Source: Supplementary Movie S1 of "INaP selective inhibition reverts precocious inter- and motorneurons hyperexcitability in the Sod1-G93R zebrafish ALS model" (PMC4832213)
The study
The authors use zebrafish carrying the G93R mutation of Sod1, a mutation linked to amyotrophic lateral sclerosis (ALS), and compare them with fish over-expressing wild-type Sod1 and with non-transgenic controls. They examine motor nerves, muscle, behaviour and spinal neuron activity from embryo to adult, and test the drug riluzole.

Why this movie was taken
It belongs to the spontaneous tail coiling test at 20 hours post-fertilization (hpf), one of two movies cited for it. Embryos were removed from the chorion, placed five at a time in niches in a small dish of fish water at room temperature, and filmed through a stereomicroscope at 45 frames/s for 5 min; the file seems to be a short extract. Single greyscale view, no fluorescent marker, no printed clock or scale bar. The round body is the yolk ball. The genotype is not stated for this file: control, wild-type Sod1 or G93R are all possible.

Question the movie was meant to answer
Without any touch, how often does the embryo bend its trunk, how many bends occur before it rests, and to which side is each bend?

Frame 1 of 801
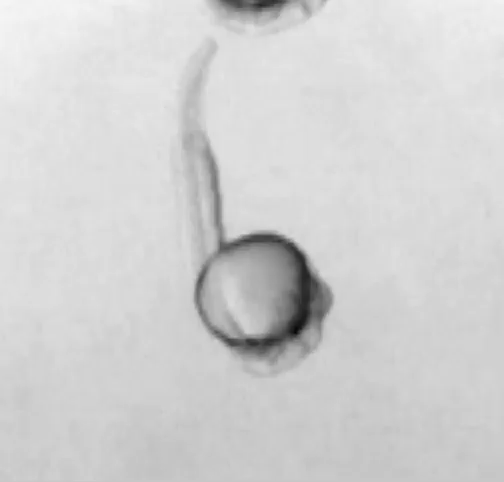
This is a zebrafish embryo at about 20 hpf, when its first motor circuit is driving movement. The head wraps around the far side of the yolk ball, and the trunk and tail extend away from it, with the thin yolk extension under the trunk ending where the tail becomes paler and more transparent. Each side carries a row of muscle segments, and primary motor neurons in the spinal cord excite them with acetylcholine. From other work at this age, pacemaker interneurons, probably using persistent sodium current, fire periodic bursts through gap junctions to the motor neurons on their own side. That side's muscle contracts almost together and coils the trunk, while commissural inhibition helps keep the two sides from contracting at once. The rhythm needs neither touch nor brain input, so coil rate, bout length and side read out spinal excitability. Mutant Sod1 might alter that, and riluzole, which reduces persistent sodium current, could test it, although this embryo's genotype is unknown.

Now the embryo appears to be between coils: the trunk lies nearly straight from the yolk, and only the tail bends gently. A single frame cannot separate rest from the start or end of a weak bend. The curve could also be resting posture, since the tail is still straightening at this stage.

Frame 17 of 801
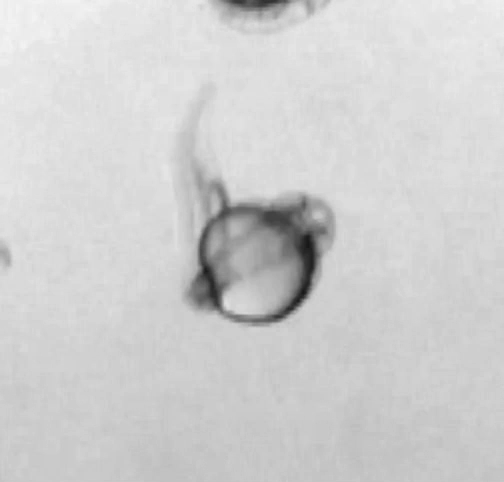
The embryo has broken out of rest into a strong movement, most simply read as the start of a spontaneous coil. Trunk and yolk held still through about the first 13 frames, so the earlier gentle tail curve was resting posture rather than a weak bend. Within the next four frames (about 90 ms at 45 frames/s) the whole embryo rolled: the head structures swung to new positions around the yolk, the trunk and yolk extension became foreshortened, and the still-extended tail was drawn toward the yolk. Nothing visibly touched it. The embryo beyond its tail barely moved, which argues against a jolt to the dish, although another neighbour's tail slid into the edge of the field, well away from this embryo, less than 0.1 s earlier. That near-coincidence is probably chance, but one event cannot show it.

Abrupt onset from rest fits a spinal pacemaker burst recruiting many motor neurons together, so muscle segments along one side probably shortened nearly at once. The contracting trunk likely turned the unattached yolk and head as a passive load. Because the bend is partly out of plane and motion-blurred, its side cannot yet be scored; nor can this frame show whether contraction has peaked.

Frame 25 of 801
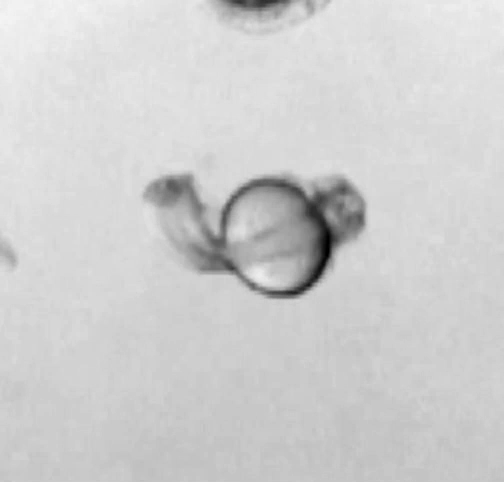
The embryo has completed a strong coil and now seems to be opening it. Within about 45 ms of the previous view (at 45 frames/s), the tail, until then still extended while the trunk beside the yolk was already shortened in view, folded in as well. The body stayed tightly folded against the yolk for about another 45 ms, then swung clear and now forms an open hook, changing little at the end of the interval. Probably the motor neuron burst has peaked and muscle tension on the contracting side is falling as calcium returns to its stores, so the stretched opposite side and stiff notochord can help unbend the trunk. Sustained weaker contraction could also hold the hook, and part of the opening may come from the body's roll.

The tail folding after the trunk could mean that anterior segments contract first, or simply that the thin tail lags in the water.

The trunk now runs across the yolk between head and tail, so the hook looks largely lateral. Left or right stays unscored because dorsal and ventral views cannot be distinguished. No opposite-side bend has appeared, so this counts as one coil so far.

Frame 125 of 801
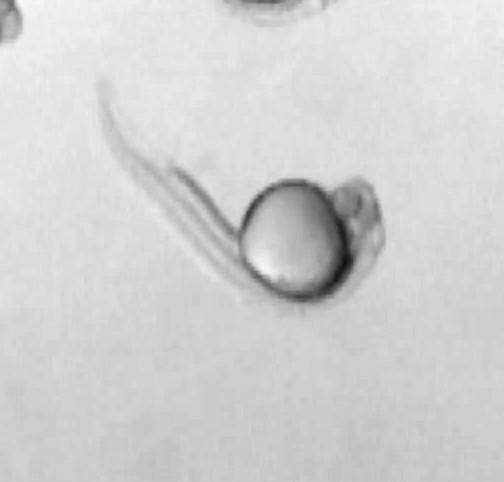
The embryo has finished its coil and returned to rest, with no second bend visible since. The trunk straightened first while the tail was still hooked, and the tail then swung out, all within about 0.2 s if the file keeps the 45 frames/s rate, which weakens the idea of a sustained contraction. The tail went directly to its resting curve with no counter-bend. Muscle tension has probably gone as the motor neurons fell silent, leaving the notochord's stiffness to straighten the trunk; the tail segments may have relaxed later, or the tail may simply have lagged in the water.

A slower phase followed: with the trunk already straight, the yolk and head rolled gradually until the embryo settled on its side, probably by gravity and passive balance rather than muscle. Now the yolk extension marks the ventral side, and the tail curves gently toward it. Coils bend sideways, so this curve fits resting posture.

A neighbour at the edge changed position while this embryo's trunk stayed straight, as expected if each spinal cord times its own bursts. The score remains one coil; its side is still uncertain.

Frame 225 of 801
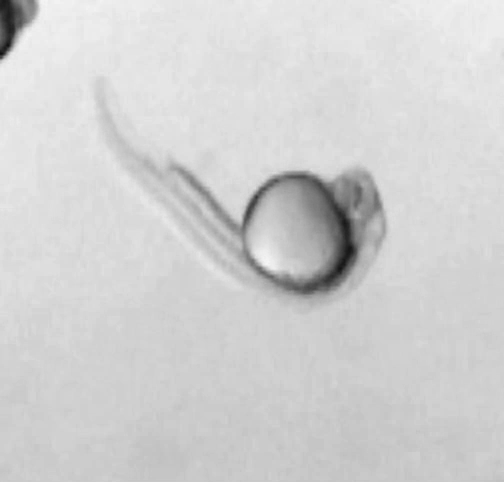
The embryo's spinal motor circuit is still between bursts: the trunk and tail keep the same outline throughout, and the gentle ventral tail curve persists. A coil like the first would have outlasted the gaps between the views, so it should have been caught, although a very brief twitch might not. The interval adds about 2.2 s of rest at 45 frames/s and no coil to the score. From other work, pacemaker interneurons drift slowly back toward firing threshold between bursts. That recovery is probably under way here, but it cannot be seen in the body.

The yolk and head shift gradually by a small amount while the tail tip stays put, without any sudden bend. This fits continued passive settling after the roll rather than muscle contraction.

Two neighbours change position at different times, one early and the other late, while this embryo stays still. That further supports each embryo keeping its own rhythm and argues against a shared jolt triggering movement.

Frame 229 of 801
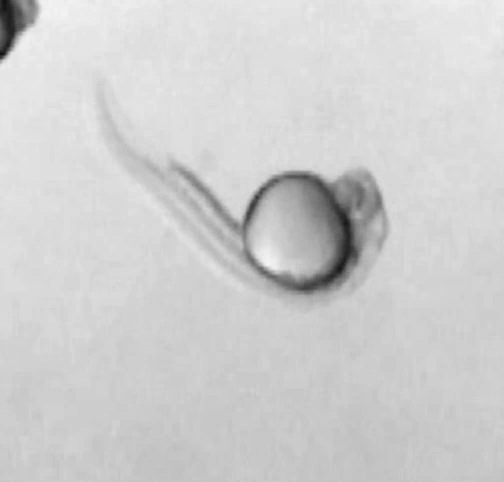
The embryo's roughly 4 s rest is probably ending, and this looks like the first stage of a second coil. Its body holds still for about the first 45 ms (at 45 frames/s). Over the next two frames the head structures beside the yolk shift, the dark margin of the yolk narrows next to the head, and the trunk edges move slightly. These changes continue in the same direction and are faster than the earlier slow settling, so renewed muscle tension fits better than passive drift.

Because the embryo lies on its side, a sideways coil should begin toward or away from the camera. That could explain why the tail tip grows fainter and the body starts to roll while its outline barely bends. Underneath, the pacemaker interneurons have probably reached threshold again and begun to recruit motor neurons on one side. A weak twitch that goes no further is still possible, so the second coil is provisional and its side unscored.

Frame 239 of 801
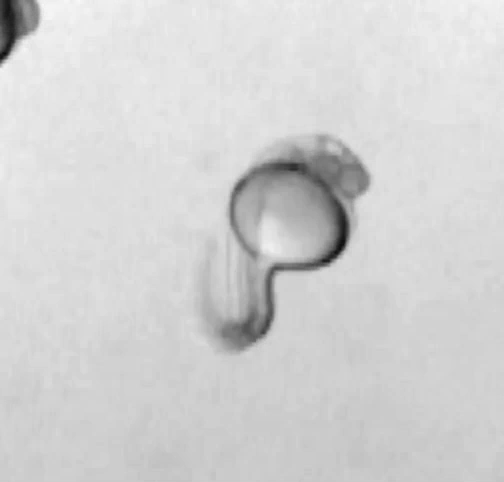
The embryo has made a second full coil, so the provisional event now counts. From near rest, its trunk and tail folded against the yolk in about three frames (roughly 70 ms at 45 frames/s), while the head and yolk turned with them. So synchronous a fold suggests that gap-junction-coupled motor neurons fired almost together and drove many muscle segments along one side.

The embryo then opened more slowly: the fold changed little over the next four frames, then the yolk extension swung clear and the tail became a looser, still blurred hook. Tension is probably falling as the burst ends, letting the notochord's stiffness unbend the trunk, although an early opposite-side contraction could add to this.

The two coils began about 4.7 s apart, which is one interval and not yet a rate. The neighbour at the edge stayed nearly still, again arguing against a shared jolt. The score is two coils; the roll still hides the side, so alternation cannot be judged.

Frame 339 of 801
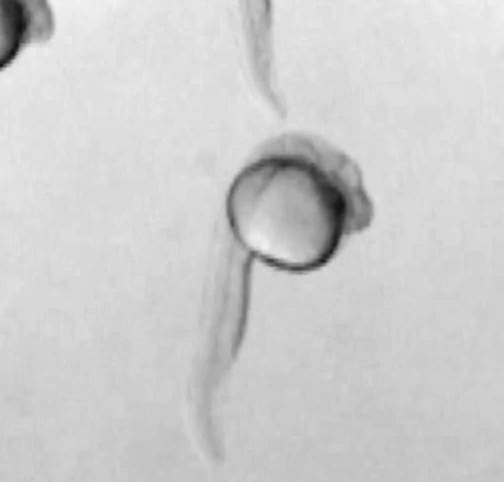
The embryo has completed its second coil and its motor circuit is again silent. Within about 0.4 s (at 45 frames/s) the trunk was straight, but the tail end was still short and dark, so it was probably still bent out of plane; it reached full length over the next 0.4 s. Tension in the last tail segments may have faded later than in the trunk, or the tail may simply have lagged passively. No opposite bend appears, which weakens the idea that a counter-contraction opened the coil.

As after the first coil, the head and yolk then rolled slowly until the embryo lay on its side with the gentle ventral tail curve, fitting passive settling. The body has held still for more than a second, so the score stays at two single coils, each followed by rest; sides remain unscored.

Late in the interval a neighbour's tail swung into view, perhaps uncoiling, while this embryo stayed still, which again supports independent rhythms.

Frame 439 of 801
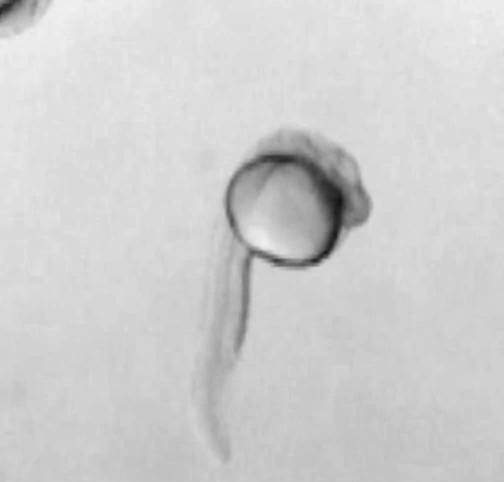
The embryo's spinal motor circuit stays silent, adding about 2.2 s of rest (at 45 frames/s) and leaving the score at two single coils. The trunk stays straight and the ventral tail curve persists, with only slight drifts of yolk and tail tip that fit passive settling.

It is now about 4.7 s since the second coil began, matching the first interval, so its pacemaker interneurons may be nearing threshold again. The trunk and head edges look slightly altered in the last view, but with no bend this cannot be called a third coil.

One neighbour rolled midway through the interval, and another's tail withdrew from view near the end, probably in coils of their own. That second tail had lain very close to this embryo's head, perhaps touching it, without setting off a bend. From other work, touch-evoked coiling appears at about 21 hpf, so contact is an unlikely driver here, but a coil straight after the withdrawal would need a cautious reading.

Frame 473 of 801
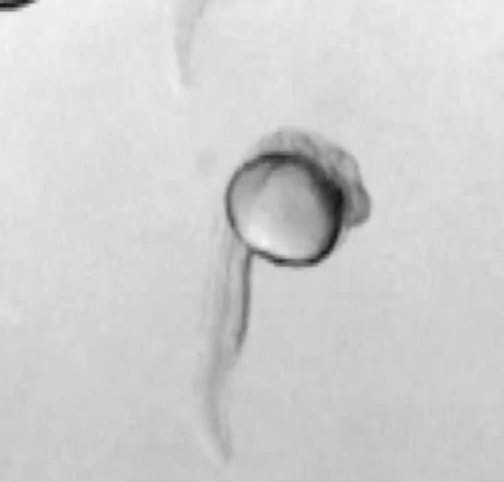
The embryo's spinal motor circuit is still silent, so the score stays at two single coils. Through another 0.75 s (at 45 frames/s) the trunk and yolk hold their positions and the resting tail curve persists. The slight edge change in the previous view did not grow into a bend, so it was not the start of a coil. No coil followed the neighbour's tail withdrawal either, which argues against contact having triggered one.

About 5.5 s have passed since the second coil began, longer than the first interval of roughly 4.7 s. This pacing is therefore not strictly clock-like; threshold crossing probably varies with the interneurons' recovery and synaptic noise. The tail looks a little thinner at the end, but so does the neighbour's, so this is probably compression.

That neighbour's tail returned within about 0.25 s, first short and dark, then bent, then straight, which fits uncoiling. The other neighbour shifted slightly later, again on its own schedule.

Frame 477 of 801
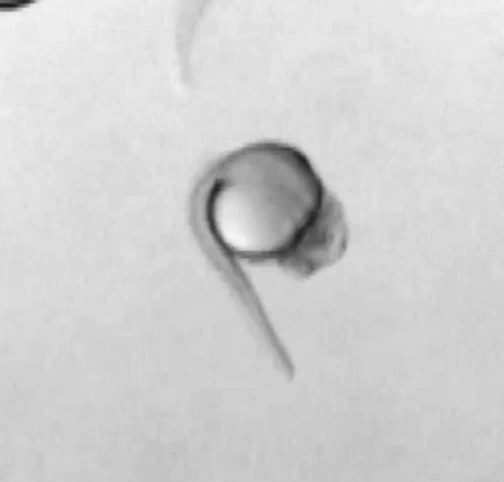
The embryo's spinal motor circuit has fired again, launching a third coil. From rest, the trunk curved around the yolk within about three frames (roughly 70 ms at 45 frames/s), as head and tail swung toward each other. Opposite turning of the two ends means the body axis is bending, not simply rolling, so muscle on one side is probably shortening. The last two views are almost identical, possibly a repeated frame, so they do not establish a peak.

The bend is concentrated beside the yolk while the tail stays straight. This could mean that the anterior trunk segments contract first or more strongly, but the shorter, narrower tail also suggests roll and out-of-plane bending. The side therefore stays unscored.

This coil began about 5.5 s after the second, against 4.7 s before, so the rhythm is only roughly regular. The neighbour's tail nearly held still, clear of this embryo, supporting spontaneous firing. The score is three coils.

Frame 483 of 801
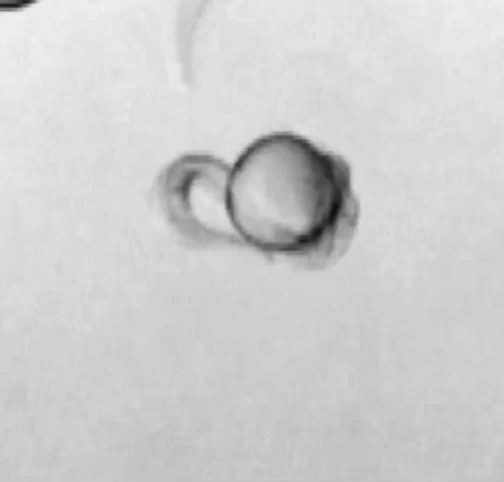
The embryo has carried its third coil to full strength and now appears to be starting to open it. The bend first lay mainly in the trunk beside the yolk. Within two frames (about 45 ms at 45 frames/s) it took in the tail, whose tip swept past the head, and one frame later the tail was folded across the yolk. This supports the earlier idea that anterior segments bend first. From other work, motor neurons on one side fire nearly together at this age, so the delay may be mostly mechanical, with the thin tail lagging through water, rather than a travelling wave of excitation.

Over the last three frames the trunk and tail formed a loop standing clear of the yolk, and the head swung back away from the tail. Muscle tension has probably passed its peak, although body roll could also expose the loop. No opposite bend is visible, and the neighbour's tail held still. The score stays at three coils, with the side of this one still unresolved.

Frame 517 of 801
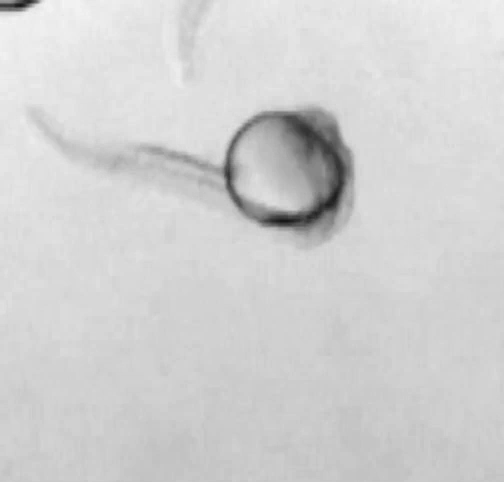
The embryo has ended its third coil and its trunk muscle has relaxed, but it may already be moving again. The trunk unfolded within about 0.13 s (at 45 frames/s) while the tail stayed hooked. The tail then swung out, still short and dark as if bent out of plane, and reached full length by about 0.4 s. This trunk-first order matches the first two coils and fits either later loss of tension in the tail segments or passive lag in the water. The body did not swing into an opposite bend; the tail simply returned to its gentle ventral curve.

After about 0.25 s of near stillness, with only slow settling, the head and yolk rolled abruptly within the last 45 ms or so. The embryo may be tipping passively past a balance point onto its side. However, the abruptness and fainter tail tip resemble the second coil's onset, so renewed motor neuron firing is possible. That would make this a two-coil bout rather than another single coil. With no clear bend yet, the score stays at three.

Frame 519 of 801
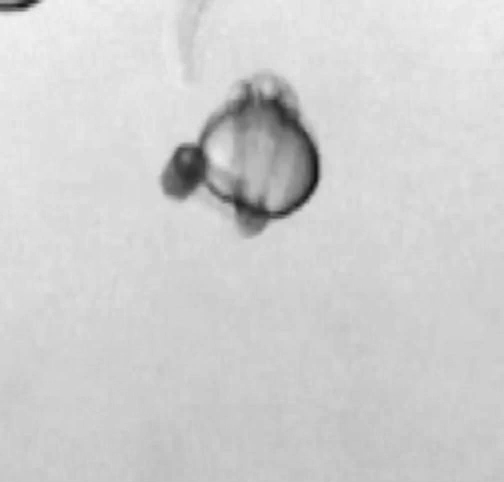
The embryo's spinal motor circuit has fired again, making a fourth coil. Within two frames (about 45 ms at 45 frames/s), the extended trunk and tail folded up against the yolk, and the head swung to a new place around it. Passive tipping could roll the body but not fold it, so the preceding head and yolk roll was probably the start of this contraction. The short, dark mass beside the yolk is probably the bent trunk seen nearly end-on, with the tail crossing the yolk. That fits a bend largely toward or away from the camera, so its side stays unscored.

This coil began roughly 0.9 s after the third, against 4.8 and 5.5 s before, so the two form a short bout. From other work, double coils pair one bend on each side within about 1 s, need glutamatergic transmission, and appear mainly from about 24 hpf [PMC8492062]. This pair could be an early example, or the same side may have burst twice; alternation cannot be tested here. The neighbour's tail barely moved.

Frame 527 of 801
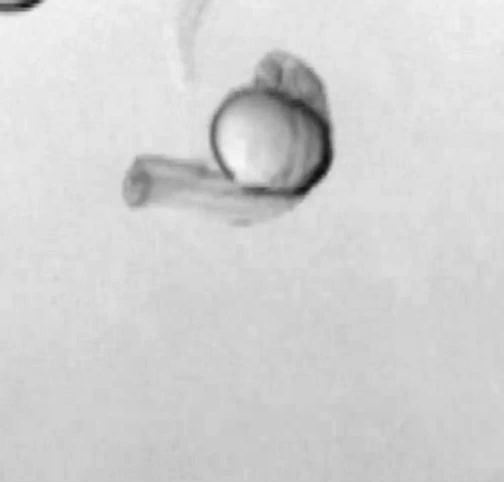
The embryo is opening its fourth coil, trunk first. Over about 0.18 s (at 45 frames/s), the trunk first emerged slowly from beside the yolk, then straightened quickly. The tight bend moved outward with it and now lies in the tail, where the dark end seems to be the fold seen end-on. A small bump along the trunk may be the tail tip, folded back over or under it. Tension has probably fallen in the anterior segments, letting the notochord unbend them, while the tail segments may still be contracting or simply lagging in the water, as in the two earlier coils.

The embryo also rolled from a roughly symmetrical view of its head toward its side, so this out-of-plane fold fits a sideways coil. If the image is not mirrored, its left flank faces the viewer, so a fold toward the camera would be leftward. Its depth is unclear, so the side stays unscored. No opposite bend appears, leaving the score at four coils.

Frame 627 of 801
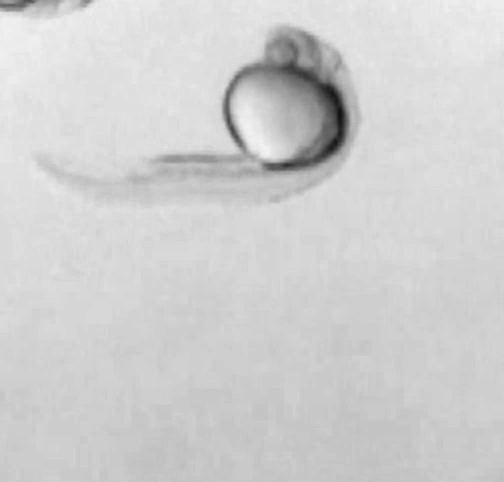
The embryo has ended its fourth coil and its spinal motor circuit is silent again, so the third and fourth coils stand as a two-coil bout followed by rest. Within about 0.2 s (at 45 frames/s) the folded tail swung out nearly to full length and went directly to its gentle ventral curve, with no counter-bend, as expected once tension had gone from the last tail segments. The body then lay on its side, and only slight settling of the yolk followed. It has since held still for about 1.8 s, well past the 0.9 s separating the paired coils. Both sides' pacemaker interneurons are probably recovering.

Within about 0.4 s of the previous view, the edge neighbour rolled its head and yolk into view and the other neighbour's tail left, without returning. Those two may have jostled each other, but their later shifts drew no response here. The score is four coils in three bouts, sides unresolved.

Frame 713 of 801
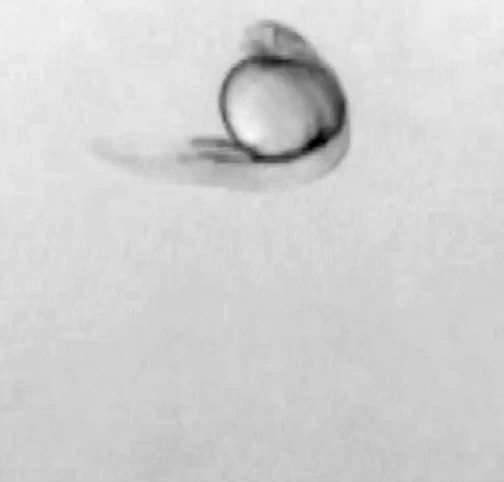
The embryo's spinal motor circuit has probably ended its rest and is launching a fifth coil. Trunk, yolk and head held still for about 1.9 s (at 45 frames/s). Within the last 45 ms or so, the body and yolk extension then shortened in view, the tail drew toward the yolk and the head rolled. Slow settling could turn the body but would not shorten it this quickly, so motor neuron firing and one-sided muscle shortening fit better. With the embryo on its side, a lateral bend would point largely toward or away from the viewer, which explains foreshortening without an obvious curve. The doubled yolk extension suggests blended frames during fast motion. Peak and side remain unresolved, so the fifth coil is provisional.

It begins about 4.4 s after the fourth, or roughly 5.3 s after that bout began, close to the earlier 4.8 and 5.5 s. Pacemaker recovery therefore seems similar after single and paired coils. The edge neighbour drifted out of view well beforehand, so contact is an unlikely trigger.

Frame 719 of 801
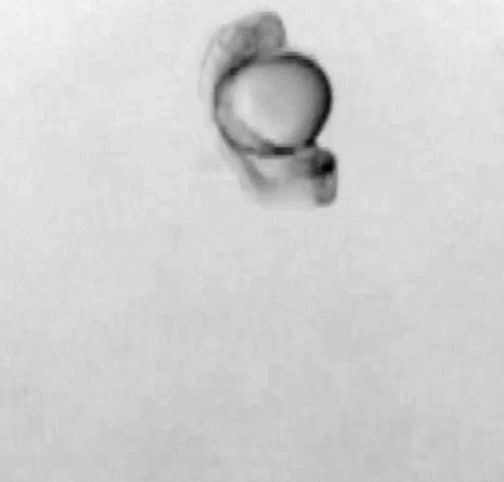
The embryo has carried its fifth coil through to a strong fold, so that provisional event now counts. The trunk beside the yolk shortened and folded first while the tail still trailed out straight, and the tail then folded in, leaving a compact body against the yolk within about 90 ms (at 45 frames/s). This fits another burst of coupled motor neurons driving many segments on one side. As in the third coil, the tail's delay may mean that anterior segments lead, or only that the thin tail lags in the water. Two dark patches, joined by a paler stretch of body, are probably where the bending axis turns toward or away from the viewer and light crosses more tissue.

Over the last two frames the fold became a loop standing clear of the yolk, and the trunk now emerges on the opposite side of the yolk from before. The contraction has probably rolled the whole embryo over, so this shift is not a counter-bend. Tension may be just past its peak, as the loop is slightly looser. No neighbour is in view, supporting spontaneous firing. The score is five coils in four bouts, with this side also unresolved.

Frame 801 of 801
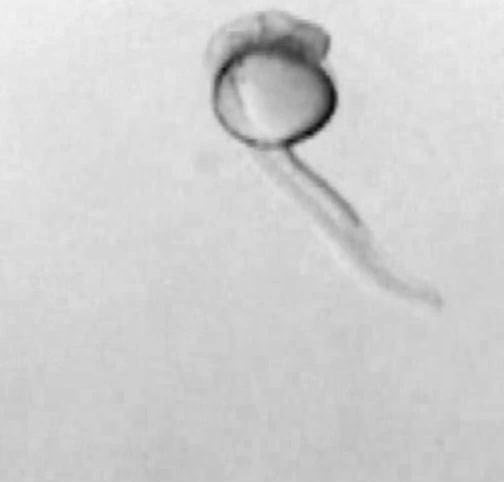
The embryo has ended its fifth coil and its spinal motor circuit is silent again. Within about 0.3 s (at 45 frames/s) the trunk was extended but the tail tip was still short and dark, as if bent out of plane. By 0.6 s the tail had reached full length with its gentle ventral curve. This again fits trunk-first relaxation, with tail segments relaxing later or lagging in the water. The body went straight from fold to rest, with no counter-bend.

The head and yolk then settled slowly, probably passively. If the image is not mirrored, the right flank now faces the viewer, supporting the roll onto the other side.

The embryo has rested for over a second, longer than the 0.9 s between paired coils, so the fifth probably stands alone. The final score is five coils in four bouts over about 18 s, with bouts starting roughly 4.8 to 5.5 s apart. The pacemaker is active but not clock-like. Coil sides, alternation and any genotype effect remain unresolved.

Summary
In this roughly 20 hpf embryo, the young spinal motor circuit repeatedly drives coils without visible touch. From other work, rostrally placed pacemaker interneurons excite motor neurons on their own side through gap junctions [PMC8492062], and a persistent sodium current that riluzole blocks drives the bursts [PMC3525839]. The movie shows only the resulting movement. Assuming 45 frames/s, coils began at about 0.3, 5.1, 10.5, 11.4 and 15.8 s of a 17.8 s extract. From rest, the body reached its tightest fold in roughly 0.1 to 0.2 s. The trunk then reopened, and the tail straightened after it, most of the length returning within about 0.2 to 0.45 s, probably as muscle tension fell and the stiff notochord unbent the body. Head and yolk settled slowly and passively, and the body lay nearly still with a gentle ventral tail curve until the next bout. Bouts began 4.8 to 5.5 s apart, so the rhythm is fairly regular but not clock-like.

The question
The movie answers this partly. The embryo bent five times in about 18 s, roughly 17 coils per minute, though so short an extract gives only a rough rate. Counted from onset to rest, its four bouts held one, one, two and one coils (frames 13–125, 227–339, 473–627 and 711–801). No counter-bend followed any coil's opening. The embryo in the companion movie, also of unstated genotype, folds at least a dozen times in 387 frames, so it is busier if both files run at the same rate. Side is not answered. At rest the embryo lies on its flank, so sideways bends point largely toward or away from the viewer, as in frames 519–527. The third coil opens partly in the image plane (frames 483–489), but dorsal and ventral views cannot be told apart. Alternation therefore cannot be scored. With genotype unknown, the movie says nothing about mutant Sod1 or riluzole.

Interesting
First, the third and fourth coils began only 0.9 s apart, yet the next bout came after a near-usual interval. From other work, double coils bend one side then the other within about 1 s, need glutamatergic transmission and appear around 24 hpf [PMC8492062]. This pair may be an early example, with both sides then recovering together. The timing is fairly sure, but one pair proves little. Longer dorsal recordings with bilateral calcium imaging, with and without glutamate or glycine receptor blockers, would test it.

Second, the trunk led the tail. It reopened first in all five coils (frames 29 and 527 are clearest), and in the third and fifth it also bent while the tail was still straight (frames 477 and 715). Anterior segments may contract and relax earlier, as rostral pacemakers might favour, or the tail may lag in water. The order is fairly sure, the cause is not. Segmental muscle calcium imaging, or motor nerve recording in paralysed embryos, would separate these.

Third, the embryo changed the flank facing the viewer, probably left at frame 229, right at 473, left at 627 and right at 801. Coiling may reorient a loose embryo, perhaps by bend direction. The turn is likely; the link to side is speculative. Two-angle filming would test it.

